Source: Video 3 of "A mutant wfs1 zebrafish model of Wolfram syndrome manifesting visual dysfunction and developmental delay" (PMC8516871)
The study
The authors characterise zebrafish lines homozygous for nonsense mutations in wfs1a or wfs1b, the two zebrafish orthologues of WFS1. WFS1 encodes the endoplasmic reticulum protein Wolframin, and recessive mutations cause Wolfram syndrome, whose features in patients include optic atrophy. They examine development, movement, retina, vision and fertility.

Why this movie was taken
It is an example of the optokinetic test of visual function. A 12-month-old fish, anaesthetised for mounting, is held in foam in a dish of tank water and tested once awake, inside a rotating drum with a black and white grating (0.8 cm, 6.5 cm from the eye). The clip is a cropped portion of a 16 rpm (96 degrees/s) run; full runs were 30 s clockwise, then 30 s anticlockwise. Stereomicroscope with Nikon camera, 30 fps; no fluorescent marker. The printed clock runs from 0 to 3.3 s. No scale given. Genotype is not labelled: wild-type (AB), wfs1a−/− or wfs1b−/−; file order suggests wfs1b−/−, but this is unsure. Drum direction is not stated.

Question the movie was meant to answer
Do the eyes move in response to the rotating grating, and if so, how and how often?

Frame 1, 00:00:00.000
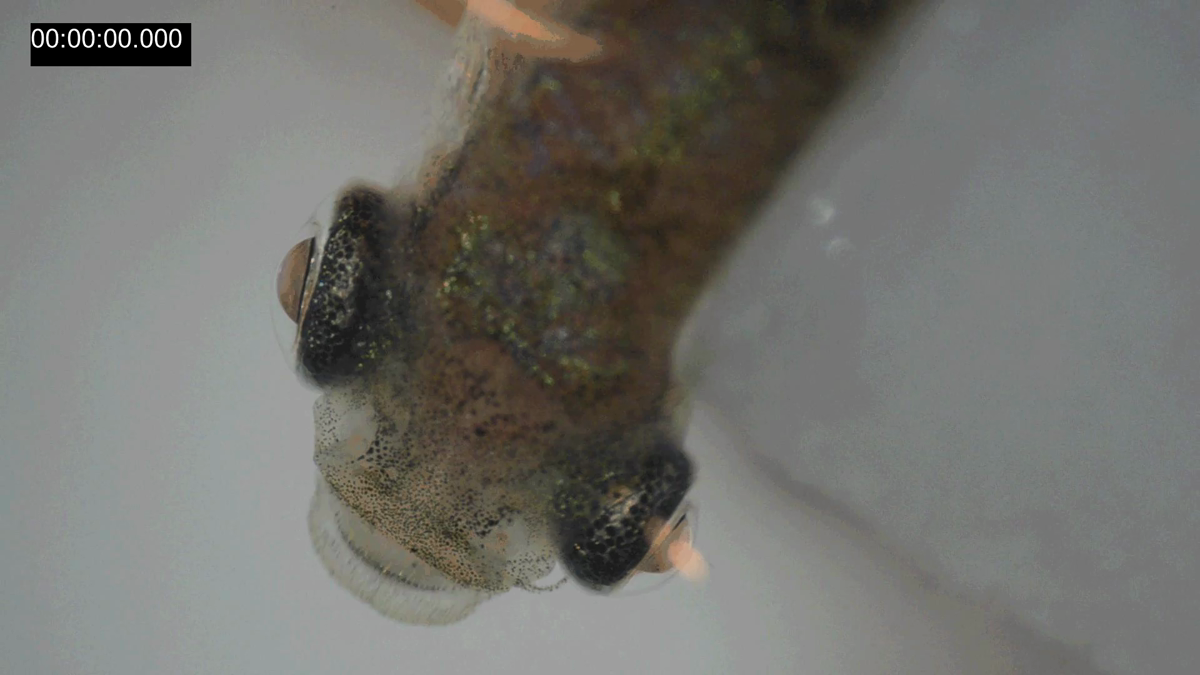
This is an awake adult zebrafish held by the body, with its head and eyes free, so the main readout is the optokinetic reflex. Photoreceptors detect the moving grating, and retinal ganglion cells carry the signal through the optic nerve. From other work in fish, the pretectum then computes whole-field motion and drives the oculomotor and abducens motor neurons. Their medial and lateral rectus muscles turn both eyes together: a slow phase follows the stripes to steady the retinal image, then a quick phase resets the eye. Loss of Wolframin, an ER protein, could weaken this loop, especially if ganglion cells or their axons degenerate as in patients' optic atrophy. At 96 degrees/s the drum is fast, so tracking may lag well behind it even in a healthy fish.

Seen from above, both eyes look externally intact, with protruding lenses and pigmented, iridophore-flecked coats. The eye on the fish's right seems turned somewhat toward the snout, while the other faces more nearly sideways. Such an unequal posture would fit both eyes being rotated in the same direction, but one frame cannot separate tracking, reset or rest. It also cannot show genotype or optic nerve health. The next frames must show whether the eyes rotate relative to the head.

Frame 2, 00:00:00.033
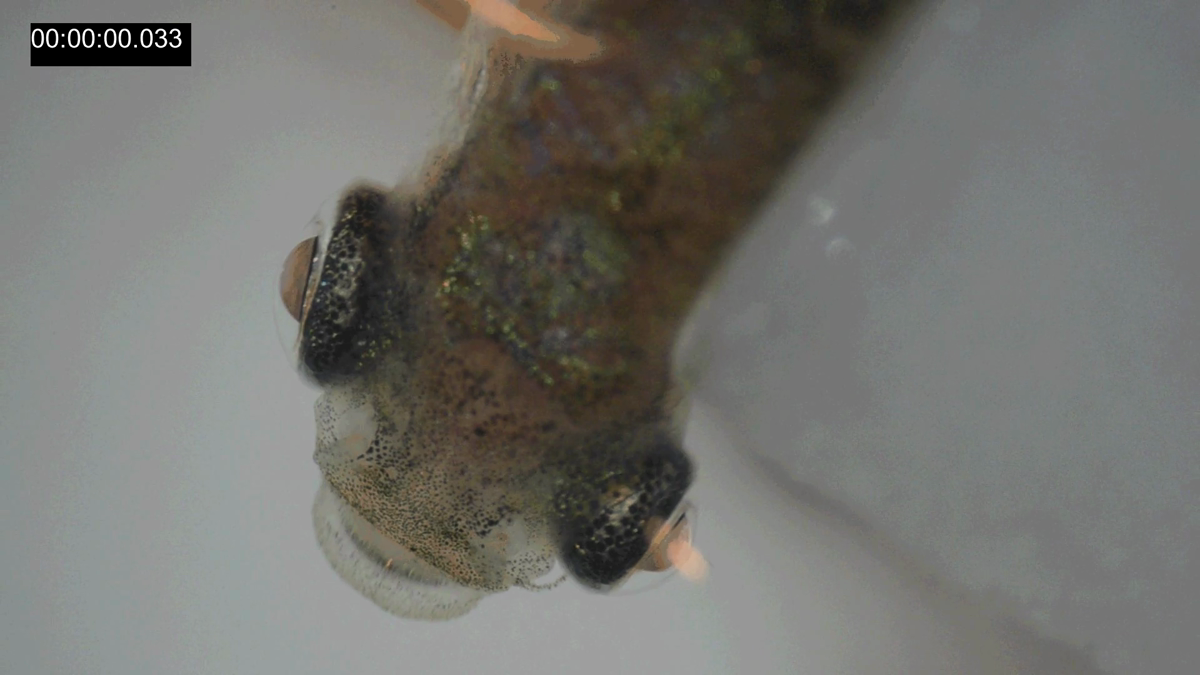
The fish is moving its jaw, probably as part of breathing. In 33 ms the pale rim of the lower jaw draws back slightly toward the upper lip and the gap between them narrows, while the nostrils and the pigment pattern on the snout stay almost in place. This suggests the adductor mandibulae, driven by trigeminal motor neurons, is raising the jaw in the closing half of a buccal pump stroke, which pushes water over the gills. A single step cannot exclude a brief, non-rhythmic jaw movement, but it does fit an animal that has recovered from the anaesthetic.

Both eyes draw slightly inward with this stroke. They also turn by less than a degree in the same sense, the right toward the tail and the left toward the snout, which one step cannot separate from the jaw's pull. No large quick phase is under way. The drum turns only about 3 degrees in this time, so slow, low-gain tracking would look about this small, and the near-stillness is not evidence of a visual defect.

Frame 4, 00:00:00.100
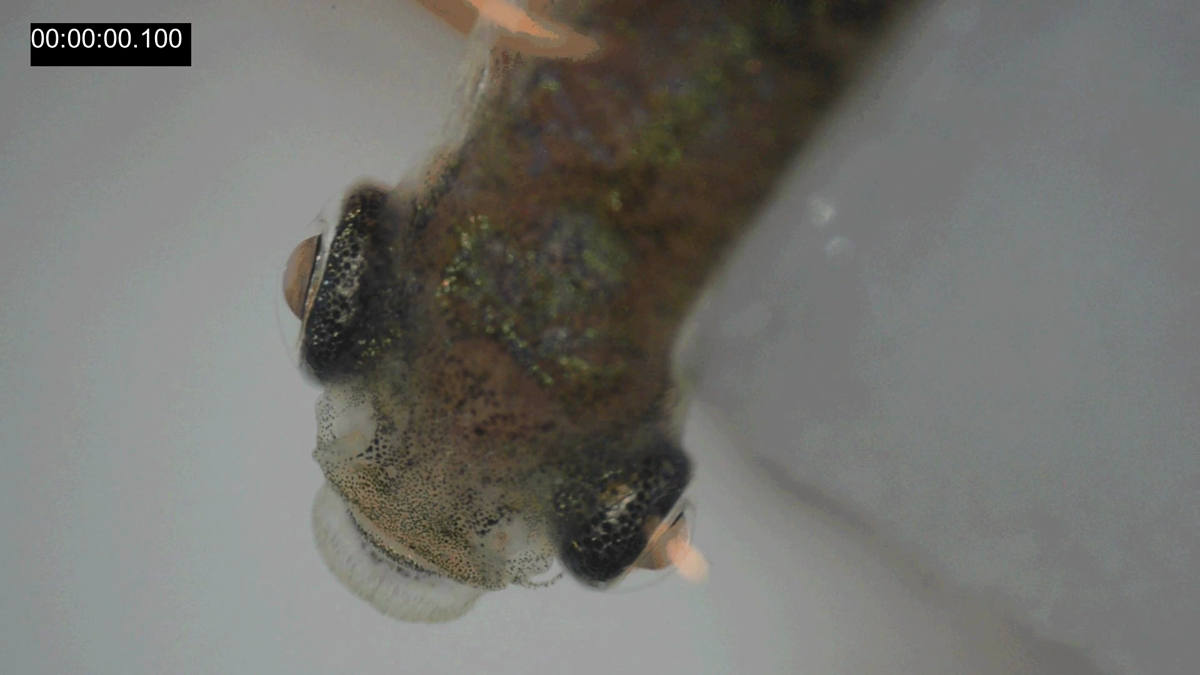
The fish is finishing one mouth closure and starting to open again, a smooth turn-round that supports breathing more than a twitch. The upper-lip fold draws back toward the snout over about 67 ms, exposing its pigmented edge. The outer rim of the lower jaw draws in a little further in the first 33 ms and then starts outward, which is the point where a buccal pump switches from pushing water over the gills to drawing it in. Rhythm still requires repeats.

Both eyes are turning together. The right eye rotates about 1 degree toward the tail and the left a little over half a degree toward the snout, while the pigment on top of the head holds still. That is what an early slow phase would do, with the right lateral and left medial recti pulling, while the drum moves about 6 degrees. The two eyes also edge inward in mirror-like fashion with the jaw, so part of the right eye's turn may be mechanical, and so small a movement is only suggestive of tracking. Neither eye makes a large quick phase.

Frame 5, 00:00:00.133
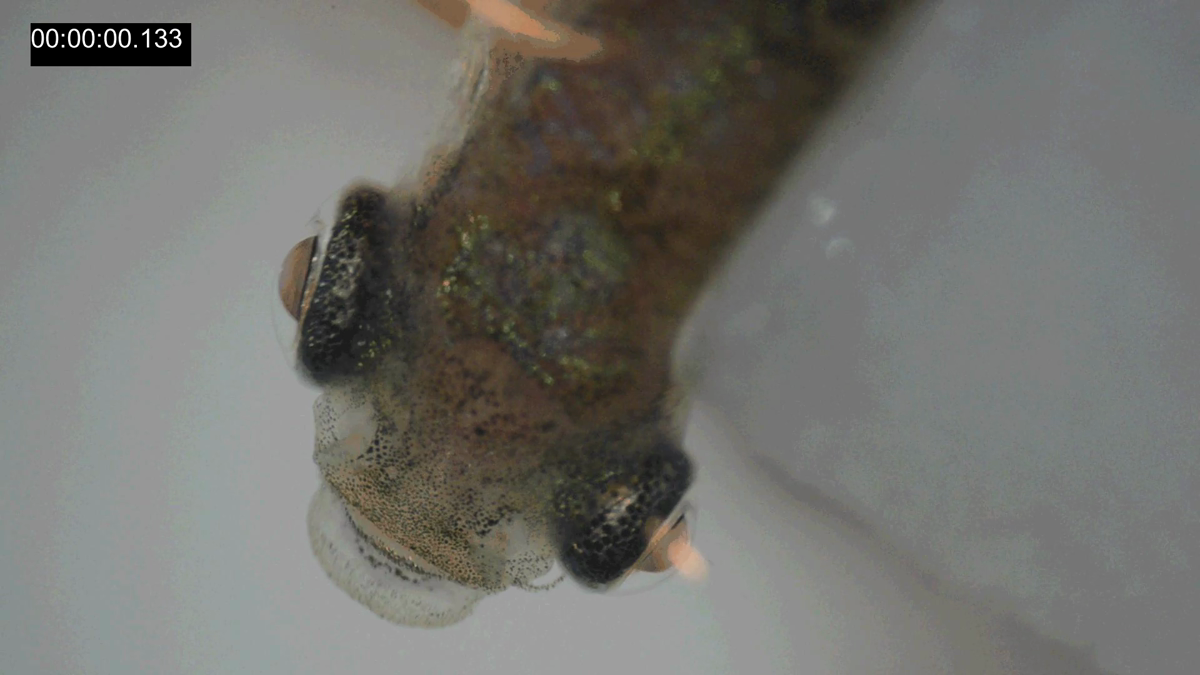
The fish is now opening its mouth, probably the expansion half of a buccal pump stroke that draws water in. The lower jaw's rim moves away from the snout and a row of pigment spots inside the lip comes into clearer view, while the pigment on top of the head stays put.

The eye on the fish's right shifts outward as a whole, lens and both ends of the eye together, and the other eye edges outward too. This is displacement rather than rotation, so it is probably mechanical: in other teleosts, muscles swing the cheek skeleton outward as the mouth cavity expands, which could push on the eyes.

Neither eye rotates measurably in this one step, but a 33 ms pause does not undo the earlier turn: since the start, the right eye has gained between 1 and 2 degrees toward the tail and the left about 1 degree toward the snout. Slow following therefore remains possible. There is no quick phase, and 133 ms is too short to expect one.

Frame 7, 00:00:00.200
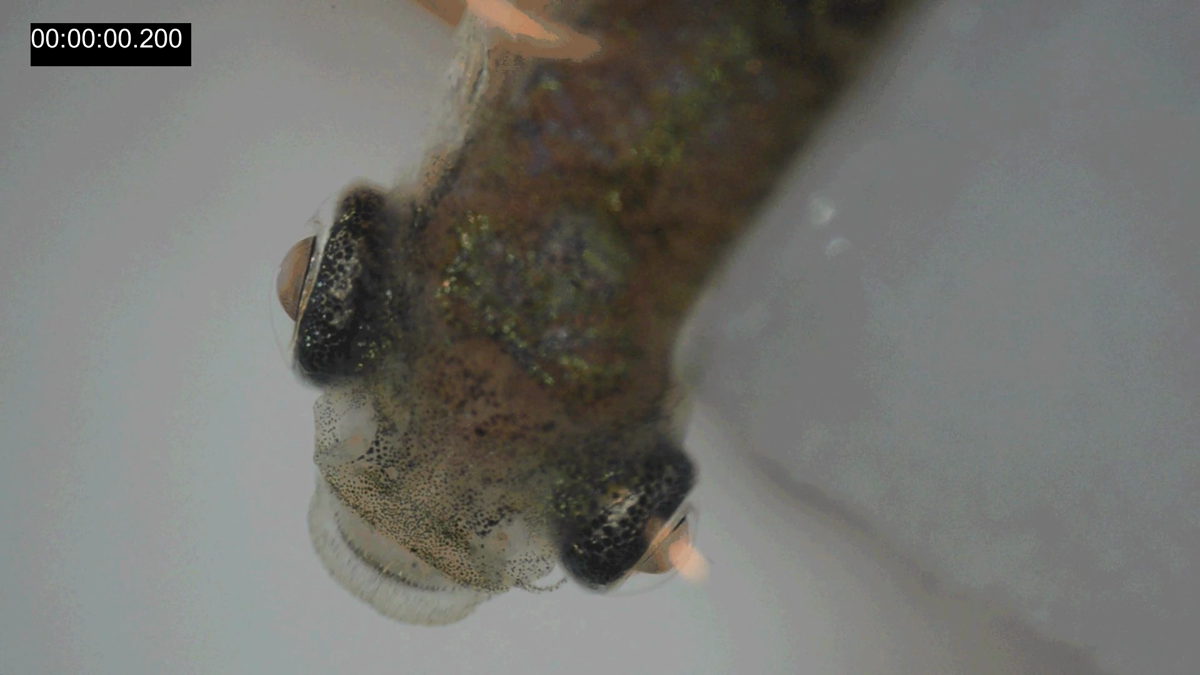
The upper jaw has reversed direction: the fish now slides its upper lip forward, probably starting to close the front of the mouth late in the buccal pump stroke. The lip fold lengthens out from under the snout and covers much of the dark spot row exposed at 133 ms, while the lower jaw's rim and nostrils barely move. In cypriniforms the kinethmoid bone lets the premaxillae protrude, so this could instead be protrusion during continued opening. Retraction followed by extension favours a breathing cycle over a twitch, though one cycle does not establish rhythm.

Both eyes edge slightly farther outward. Tracking would rotate both eyes in the same sense, so this mirror-like shift again suggests pressure from cheek expansion, which in other fish can lag behind the mouth opening.

Under this push, both eyes keep creeping in the same sense. The right turns a little under 1 degree more toward the tail and the left about a third of a degree more toward the snout, while the drum turns about 6 degrees and no quick reset occurs. Over the first 200 ms the eyes have turned about 2.5 and 1.3 degrees, which fits a weak slow phase, though breathing may add to the right eye's share.

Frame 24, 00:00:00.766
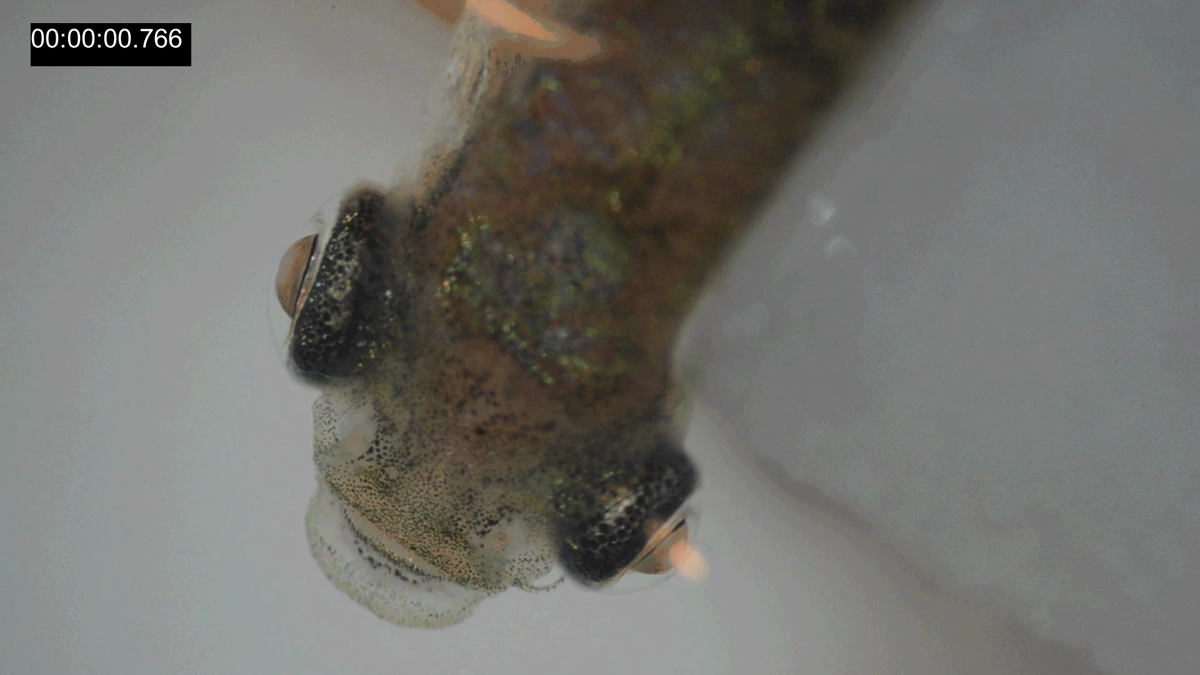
The fish is following slowly with both eyes while it breathes. Since 0.2 s the right eye has turned nearly 3 degrees toward the tail and the left nearly 3 degrees toward the snout, with the top of the head still. This steady conjugate turn of about 5 degrees per second looks like an optokinetic slow phase, probably with the right lateral and left medial recti shortening gradually. The drum moves about 54 degrees in this time, so the gain is only near 0.05, and a slow drift from a leaky gaze-holding circuit could look similar. No quick phase interrupts it.

The fish is also breathing rhythmically, which settles the question of cycle versus twitch. The upper-lip fold slides forward over the dark spot row in about 33 ms, then draws back over roughly 100 ms, and the row is exposed again about 200 ms after its last exposure. That is 4.9 strokes per second, probably driven by a hindbrain respiratory generator acting through jaw motor neurons. Recovery from handling or anaesthesia might raise this rate, but there is no baseline here.

Both eyes shift outward as the lower jaw opens and inward as it closes, about 33 ms behind it, which supports mechanical coupling to the mouth cavity. The push is mirror-like, so it cannot account for the shared turn.

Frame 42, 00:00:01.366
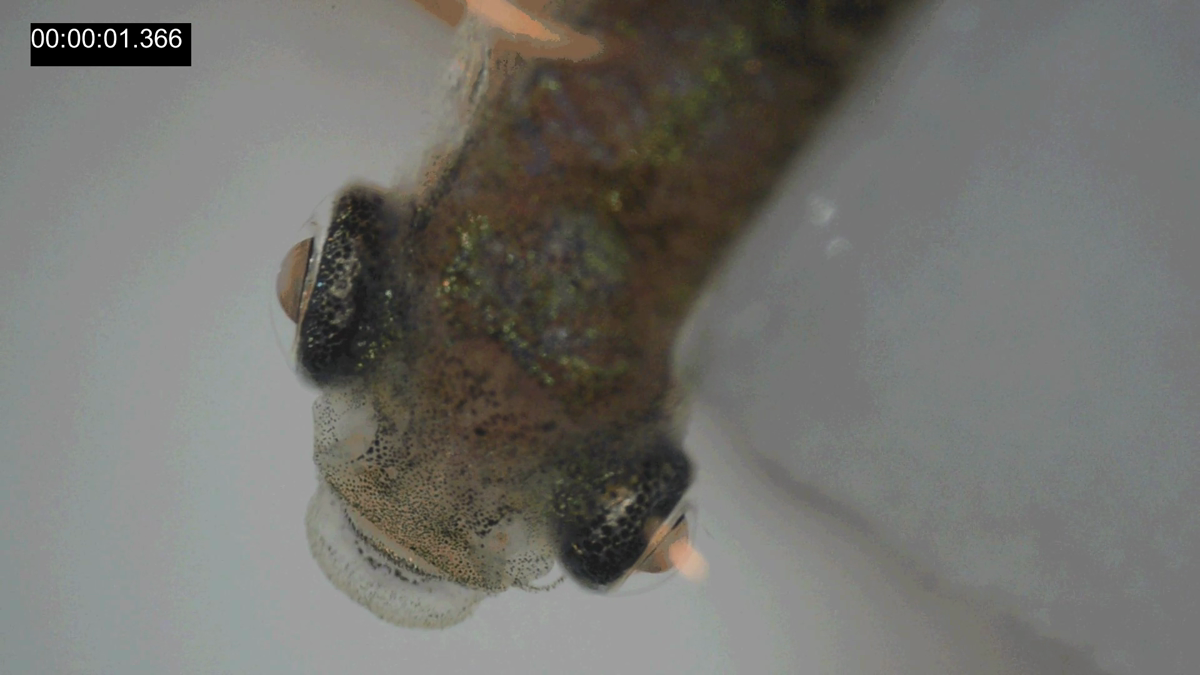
The fish has made its first quick phase. Between about 0.90 and 0.97 s the right eye snaps roughly 13 degrees toward the snout and the left 8 to 10 degrees toward the tail, while the head pigment stays in place. A turn this large, near 200 degrees per second in the right eye, is a saccade: burst commands through oculomotor and abducens neurons probably fire the right medial and left lateral recti together. In larval zebrafish, hindbrain neurons encode such fast conjugate movements during the optokinetic response (PMC8209155).

Before the snap, both eyes are still at the end of the earlier slow turn; after it they move straight back the way they had been drifting. By 1.37 s the right eye has regained 6 to 7 degrees toward the tail and the left 4 to 5 toward the snout, leaving each about 4 to 5 degrees short of its 0.77 s position. Slow drift, opposite reset and renewed drift make the sawtooth of optokinetic nystagmus.

The new slow phase averages roughly 16 degrees per second in the right eye and 11 in the left, fastest just after the reset, against 96 for the drum. Elastic pull or integrator leak after the saccade may add to visual following here. Breathing moves the eyes in mirror-like fashion, so it cannot explain rotation in the same sense around the head.

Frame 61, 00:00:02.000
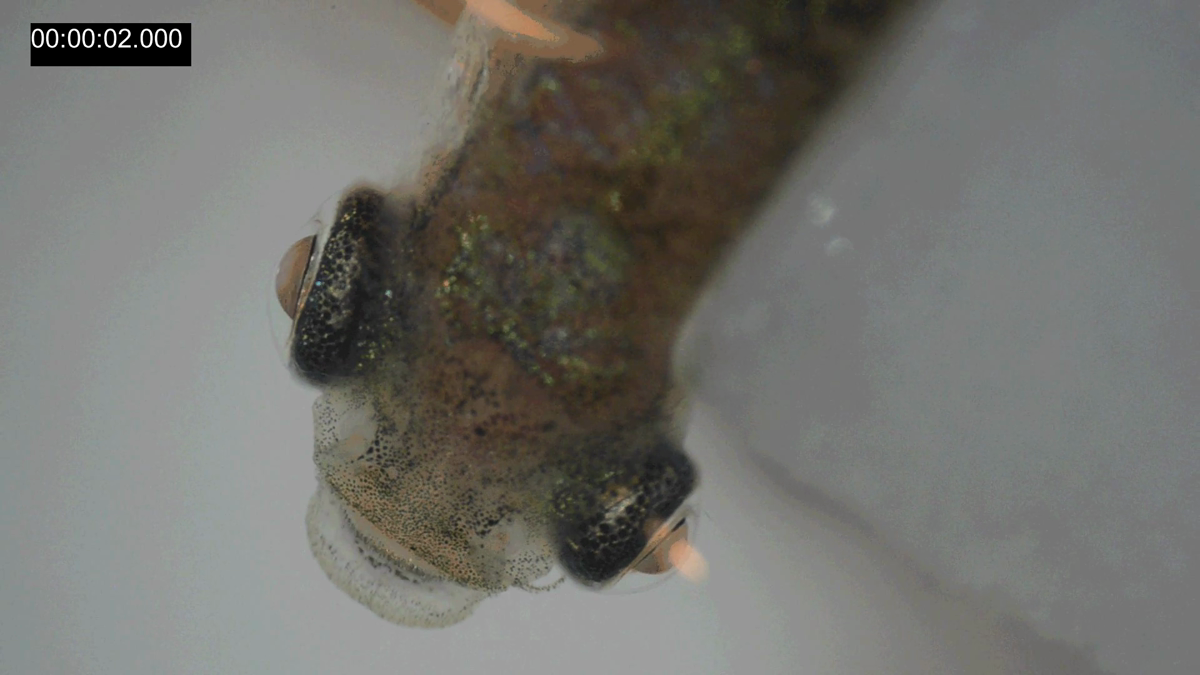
The fish is in a slow phase: both eyes continue the drift that followed the reset, without interruption. Since 1.37 s the right eye has turned about 4 degrees toward the tail, with its snout-side end farther out and its tail-side end farther in, and the left eye has turned about 3 degrees toward the snout. The change is gradual, and no quick phase occurs. Probably the right lateral and left medial recti shorten steadily while their antagonists relax. Breathing continues near five strokes per second, but its mirror-like push would not rotate both eyes in the same sense.

The drum has moved about 61 degrees, so the eyes follow at 5 to 7 degrees per second, a gain of only 0.05 to 0.07. They turn in the same sense as before the reset, which fits following of one constant drum direction; the intervening opposite turn was the reset itself. The drift is slower than just after the reset, so part of it could be leak in the hindbrain integrator, which in larval zebrafish lets the eyes fall back after spontaneous saccades in the dark with time constants of about 2 to 4 s (PMC5050213). The recovery here is faster than that.

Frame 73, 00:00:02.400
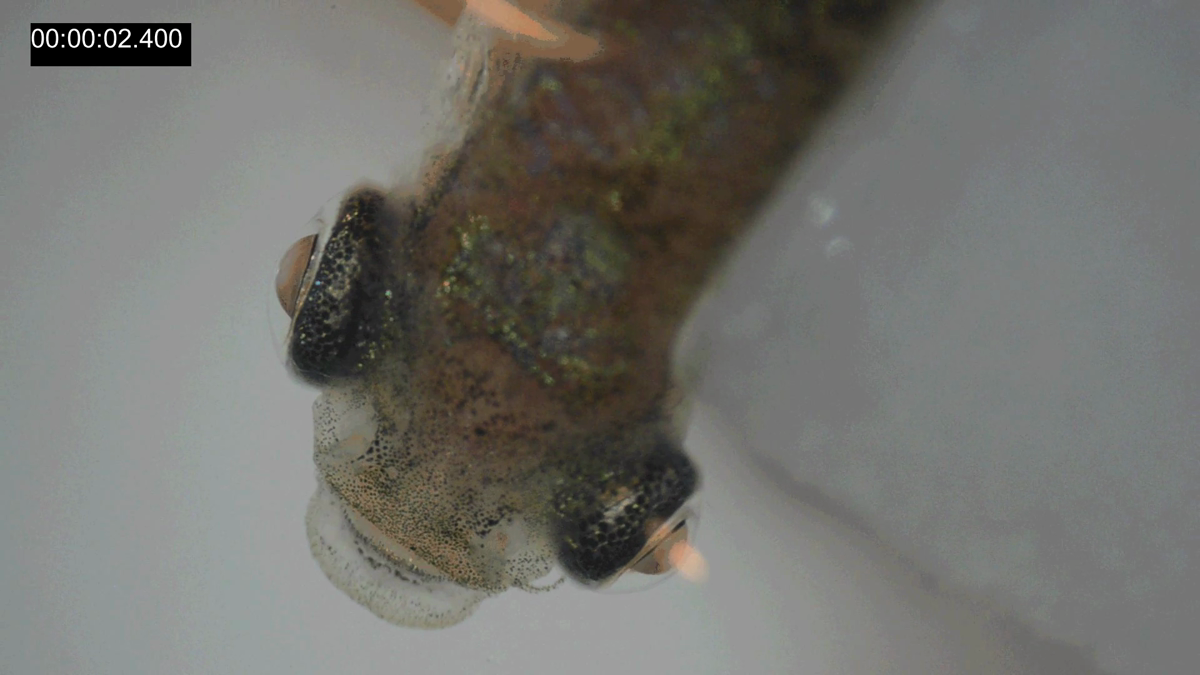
The fish is still following, more slowly. Since 2.0 s the right eye has turned about 1.5 degrees more toward the tail and the left about 1.3 degrees more toward the snout, with no quick reset. The left eye's rotation is hardly touched by breathing, so its matching turn shows that this is a real conjugate movement and not only the mouth-linked wobble.

The drum moved about 38 degrees, so the gain has fallen to roughly 0.03 to 0.04. Slowing as the eyes move further from the last reset position is what elastic pull in the orbit or a leaky hindbrain integrator would produce, because either force weakens near the resting position. The drift has not stopped, however, so a weak visual drive probably continues through the right lateral and left medial recti. The movie alone cannot divide the slow phase between the two. Low gain could reflect impaired vision, a motor limit or a drum faster than this fish can follow.

Breathing stays regular: the lip slides forward within about 33 ms and draws back more slowly, still about five strokes per second, so the slowing involves the eyes and not a general loss of motor activity.

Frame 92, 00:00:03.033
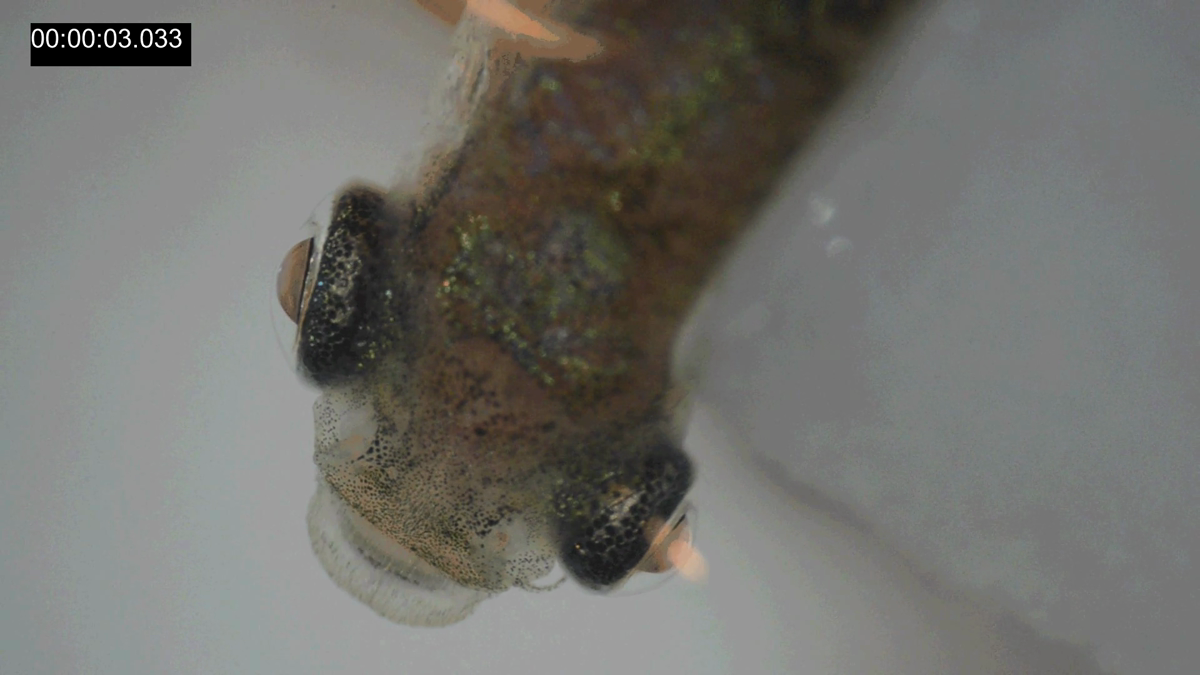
The fish has made a second quick phase in the same direction as the first. The slow turn carries on by another 1 to 2 degrees until about 2.75 s; then, mostly within one 33 ms step before 2.80 s, the right eye jumps about 12 to 13 degrees toward the snout and the left about 7 to 10 degrees toward the tail. The head pigment is still, so this is eye rotation within the head. Probably a burst from the saccade generator fires the right medial and left lateral recti, carrying the eyes back for another slow phase.

The slow phase restarts at once: by 3.03 s the right eye has come back about 4 degrees toward the tail and the left roughly 2 toward the snout. It still stands about 6 degrees, and the left about 5, short of where they were at 2.4 s. Breathing continues to shift both eyes in and out with the mouth stroke.

The two quick phases are about 1.85 s apart and equal in direction, with slow turning the other way between them. That regular one-way beat fits optokinetic nystagmus better than spontaneous small saccades, which would be expected to go both ways, but two beats are few and the drum direction is unknown. The low gain does not establish visual impairment.

